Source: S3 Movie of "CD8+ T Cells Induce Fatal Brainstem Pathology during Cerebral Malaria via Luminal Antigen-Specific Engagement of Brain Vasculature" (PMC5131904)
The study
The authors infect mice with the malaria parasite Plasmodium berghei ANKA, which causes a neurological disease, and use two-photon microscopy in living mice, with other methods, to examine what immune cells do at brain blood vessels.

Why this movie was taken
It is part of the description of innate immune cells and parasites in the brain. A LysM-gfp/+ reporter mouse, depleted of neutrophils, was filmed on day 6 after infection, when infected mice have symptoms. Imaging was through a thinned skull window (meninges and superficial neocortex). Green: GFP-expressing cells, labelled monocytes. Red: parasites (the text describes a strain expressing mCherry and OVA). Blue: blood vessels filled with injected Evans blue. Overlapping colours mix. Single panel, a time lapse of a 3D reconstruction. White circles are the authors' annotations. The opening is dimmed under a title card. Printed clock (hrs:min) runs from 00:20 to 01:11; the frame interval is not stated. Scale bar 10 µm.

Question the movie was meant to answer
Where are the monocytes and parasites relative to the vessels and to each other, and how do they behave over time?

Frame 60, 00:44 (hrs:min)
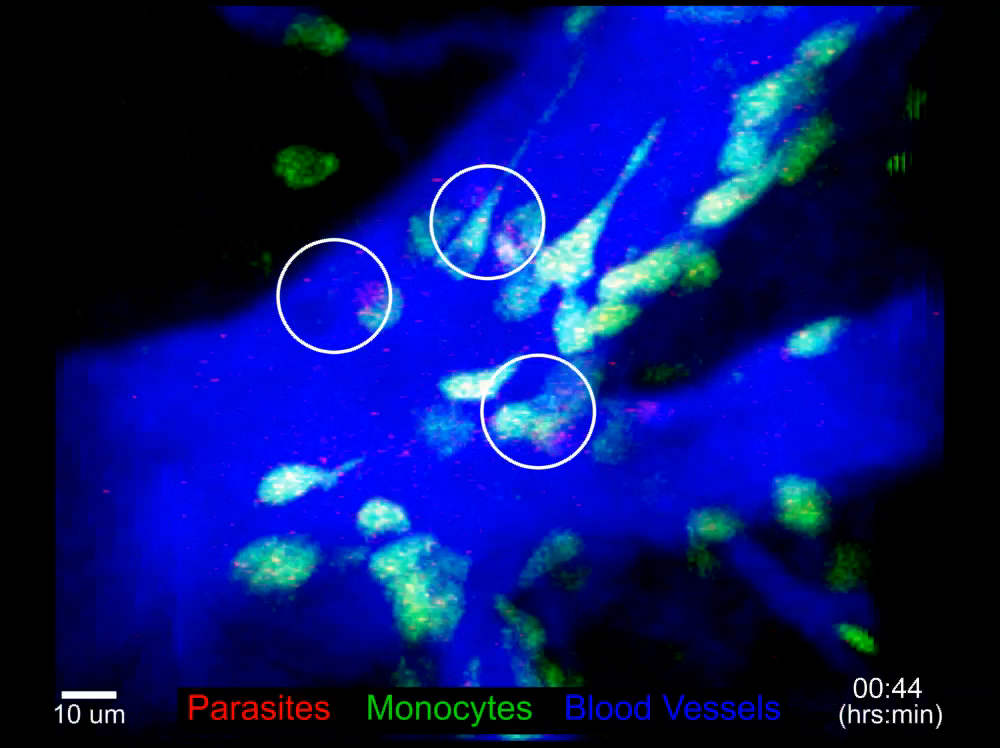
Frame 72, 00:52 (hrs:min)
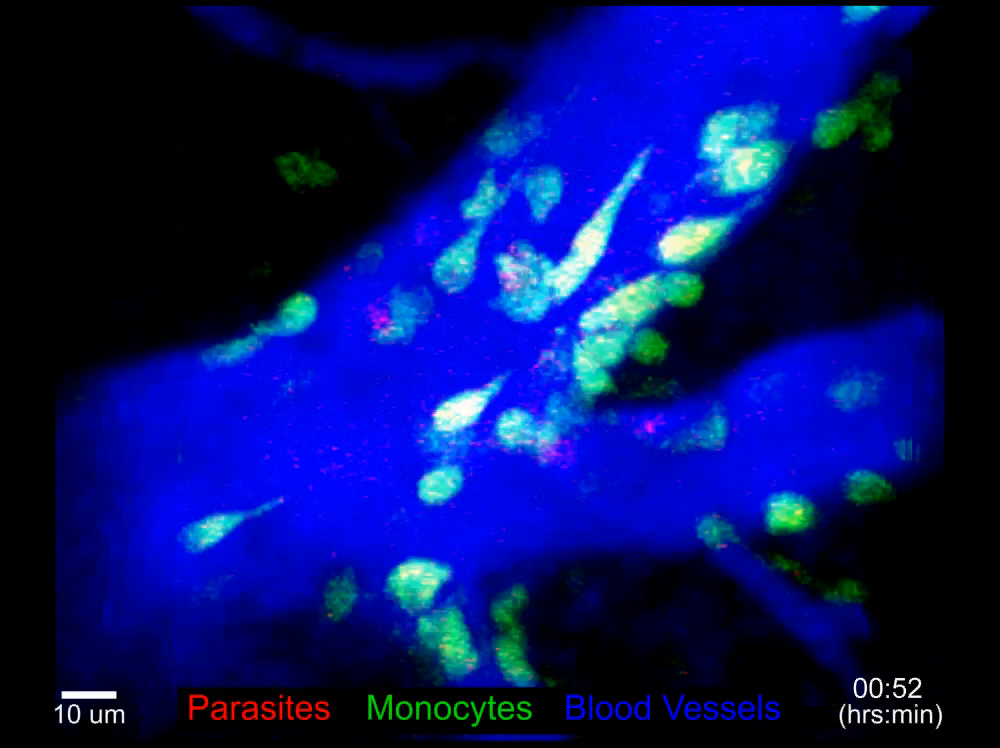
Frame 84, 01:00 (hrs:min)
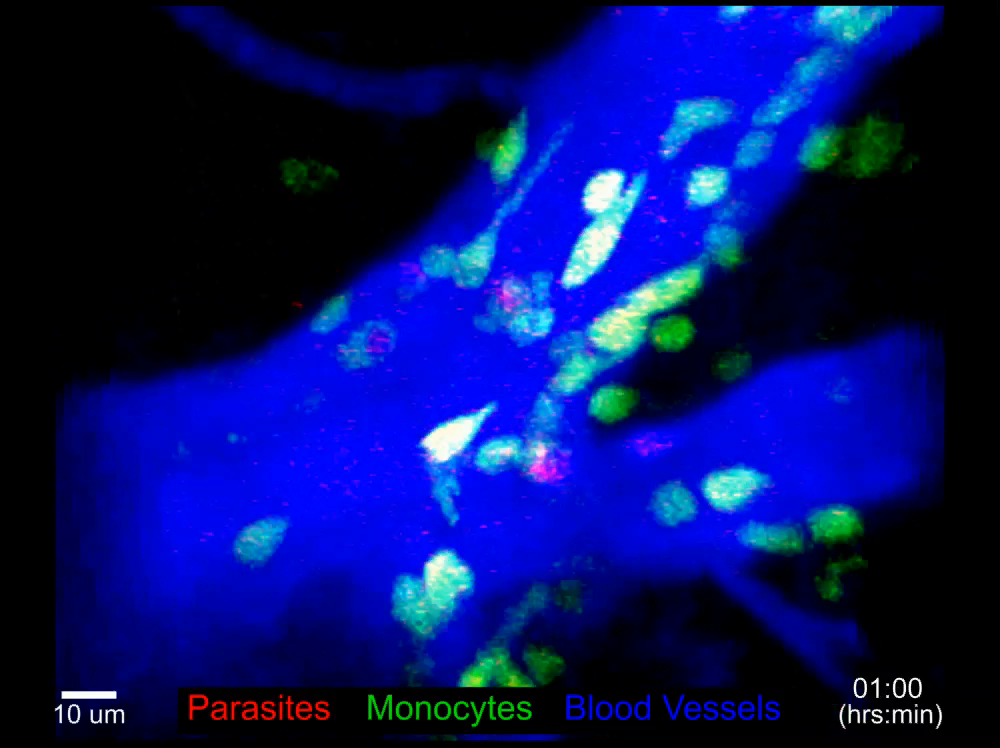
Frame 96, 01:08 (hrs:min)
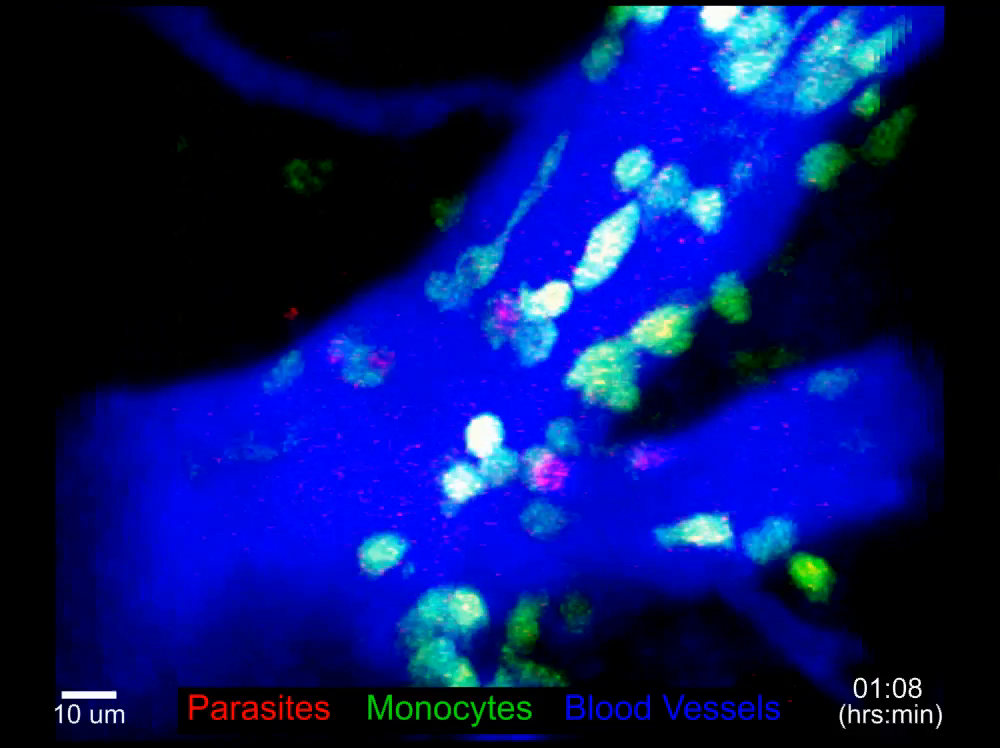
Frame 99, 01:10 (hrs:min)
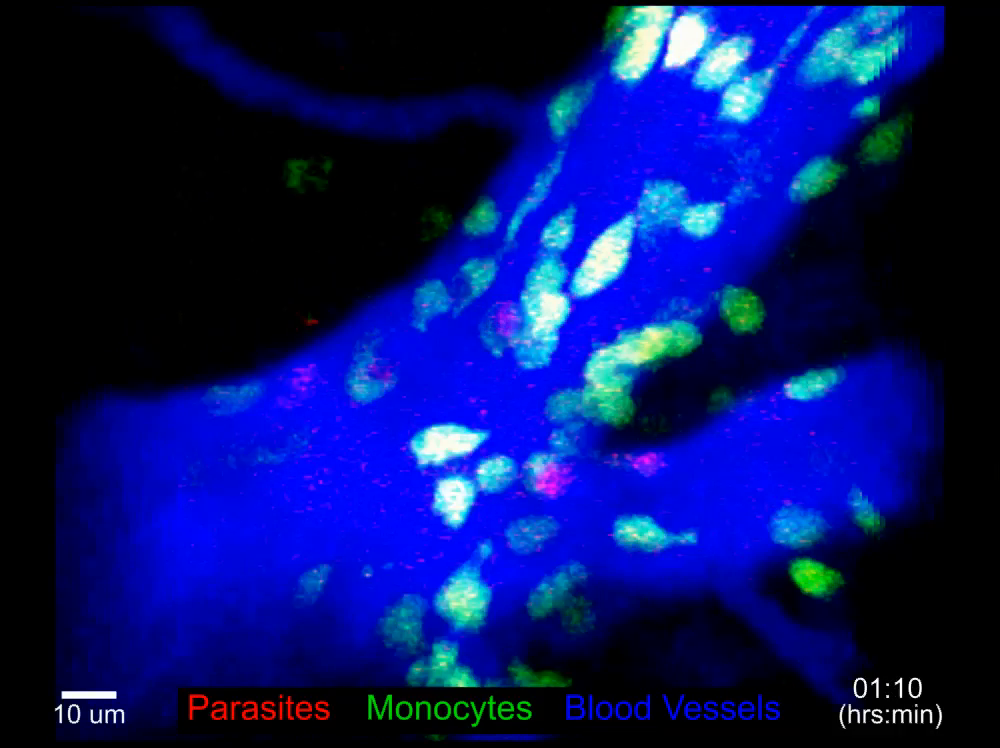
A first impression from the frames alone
A dim parasite patch travels along the wall with little GFP of its own. Seen: the patch appears at 00:43, almost stops, meets GFP cells around 00:57, looks compact at 01:01, overlies a GFP cell at 01:04, touches the compact-site monocyte by 01:07 and is beyond it by 01:10. Inference: about 2-3 µm per minute is crawling speed, so the carrier may be a GFP-low phagocyte, or GFP monocytes may pass the cargo between them. Mobile carriers could spread parasite antigen along the vessel. A red cell rolling or being dragged by a neighbouring monocyte is also possible.

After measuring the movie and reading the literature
A dye-bright parasite-coloured body creeps along a vessel
In one brain-surface vessel of one infected mouse, one parasite-coloured spot crept about 46 µm along the wall in 27 minutes inside its own small, dye-bright body with almost no immune-cell label; it brushed past labelled immune cells, and what it was and why it moved are untested.

The first reader's travelling patch is real, but it is one event: 1 body in 1 vessel of 1 mouse. The movie holds 51 distinct one-minute time points; the second half of the file is a replay. I followed the patch through 28 of 28 minutes from 00:43 to 01:10, with one position set by eye and several less certain where GFP cells overlap. After correcting a vessel drift of about 59 pixels, it travels about 46 µm along the wall: near 3 µm/min, then almost stopped from 00:47, then near 3 µm/min again from 01:00.

In 15 of 28 minutes its green signal is about 9, against 5 in nearby plasma and about 250 in labelled cells. In the others it touches or overlies labelled cells. It then moves on alone, leaving the compact-site monocyte and a dim GFP haze behind.

The blue channel adds something new. The patch lies in a body brighter in Evans blue than plasma at matched wall depth in 28 of 28 minutes, about 6 µm wide with a red core of about 3 µm. Labelled leukocytes look dark instead, as published for adherent leukocytes in such venules. The persisting disc argues for one object rather than cargo passed between monocytes.

What the body is remains untested: there is no red-cell, leukocyte or death marker, no single section, no measured flow direction, and blue is saturated. I favour a dye-permeable infected red cell or ghost dragged along the wall (about 40%), over a small dye-loaded GFP-low phagocyte (25%) or dye leaking into red with no parasite (25%).

Several measurements count against a confident reading. Plasma red rises with blue. Patch red and blue saturation correlate (r=0.45), all 3 persistent blue spots are reddish, and red falls into the plasma range at 00:51 and 00:53; yet the median patch red is about twice the plasma 99th percentile. The early GFP-free upper patch is hardly dye-bright, and only 1 of 3 dye-bright bodies travels. In S4, the only other opened movie with parasites, the three clearest vessel-side patches show no such excess and no comparable travel, though S4 was not drift-corrected.

The paper reports adherent infected cells, about 60% associated with GFP, and engulfment at three arrowed sites; Fig 2B does not mark this body. The nearest paper I opened describes infected cells slowing, stopping and being engulfed in placenta. What is left as new is the slow creep of one dye-bright, GFP-negative body along a brain vessel wall.

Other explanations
1. GFP-low phagocyte loaded with parasite and dye (about 25%). For: crawling speed, stop-and-go motion. Against: about 6 µm wide; no dark dye-excluding outline around the disc. A small cell is not excluded.
2. Evans blue leaking into red from a dye-bright body with no parasite (about 25%). For: lumen red rises with blue (mean 0.05 to 5.9); patch red and blue saturation correlate, r=0.45; the persistent compact blue spots I found (3 of 3) are all reddish; red is in the plasma range at 00:51 and 00:53; single plasma windows reach 34-74 in lower saturation bins, possibly from other patches. Against: median patch red in GFP-negative minutes is 48 against a plasma 99th percentile of about 24, and 141 at 01:01. Not settled because blue saturates.
3. Cargo passed between GFP monocytes (about 3%). Against: it moves alone for long stretches and the disc persists. Single sections were not available, so brief uptake is not excluded.
4. Separate objects joined by eye (about 5%). For: uncertain overlap minutes. Against: minute-by-minute continuity in two channels.
5. mCherry leaking into blue (about 2%). Against: the early upper patch is redder (73) with only +5 blue.
Drift alone is excluded: about a fifth of the raw path.

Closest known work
Nearest, opened (passages): PMC3561179. P. berghei infected red cells in mouse placenta slow by possible rolling contact, stop, sometimes jump to a neighbouring space, and are engulfed. Left as new: a minutes-long creep along a brain vessel wall by one GFP-negative, dye-bright body.
PMC5131904 (opened, source): adherent infected red cells and luminal phagocytosis in this same field; no travelling GFP-negative body in the passages read.
PMC4256476 (opened, passages): brain venules in the same disease under Evans blue; adherent leukocytes are dark dye-excluding ovals that roll, crawl or stop. Explains why an intact leukocyte carrier should look dark.
PMC4102563 (opened, passages): monocyte behaviour in brain vessels in this disease; infected red cells not tracked in those passages.
Search entries only, not opened: PMC5821889, PMC8485030, PMC5742122 (patrolling monocytes); PMC10659167 (NK cells damage P. falciparum-infected red cells, monocytes take up the remains).

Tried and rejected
Drift as the cause: rejected by blue-edge registration. Extravascular GFP cell as drift reference: rejected, since it barely moves while the vessel does. Replay as a repeat: rejected. Wrong-time control on the same path: discarded because drift put its points outside the vessel; replaced by matched wall depth. Handover between monocytes: no support. Searches for slowly creeping infected red cells and for Evans-blue-labelled intravascular bodies found no match; the search covers titles and abstracts only.

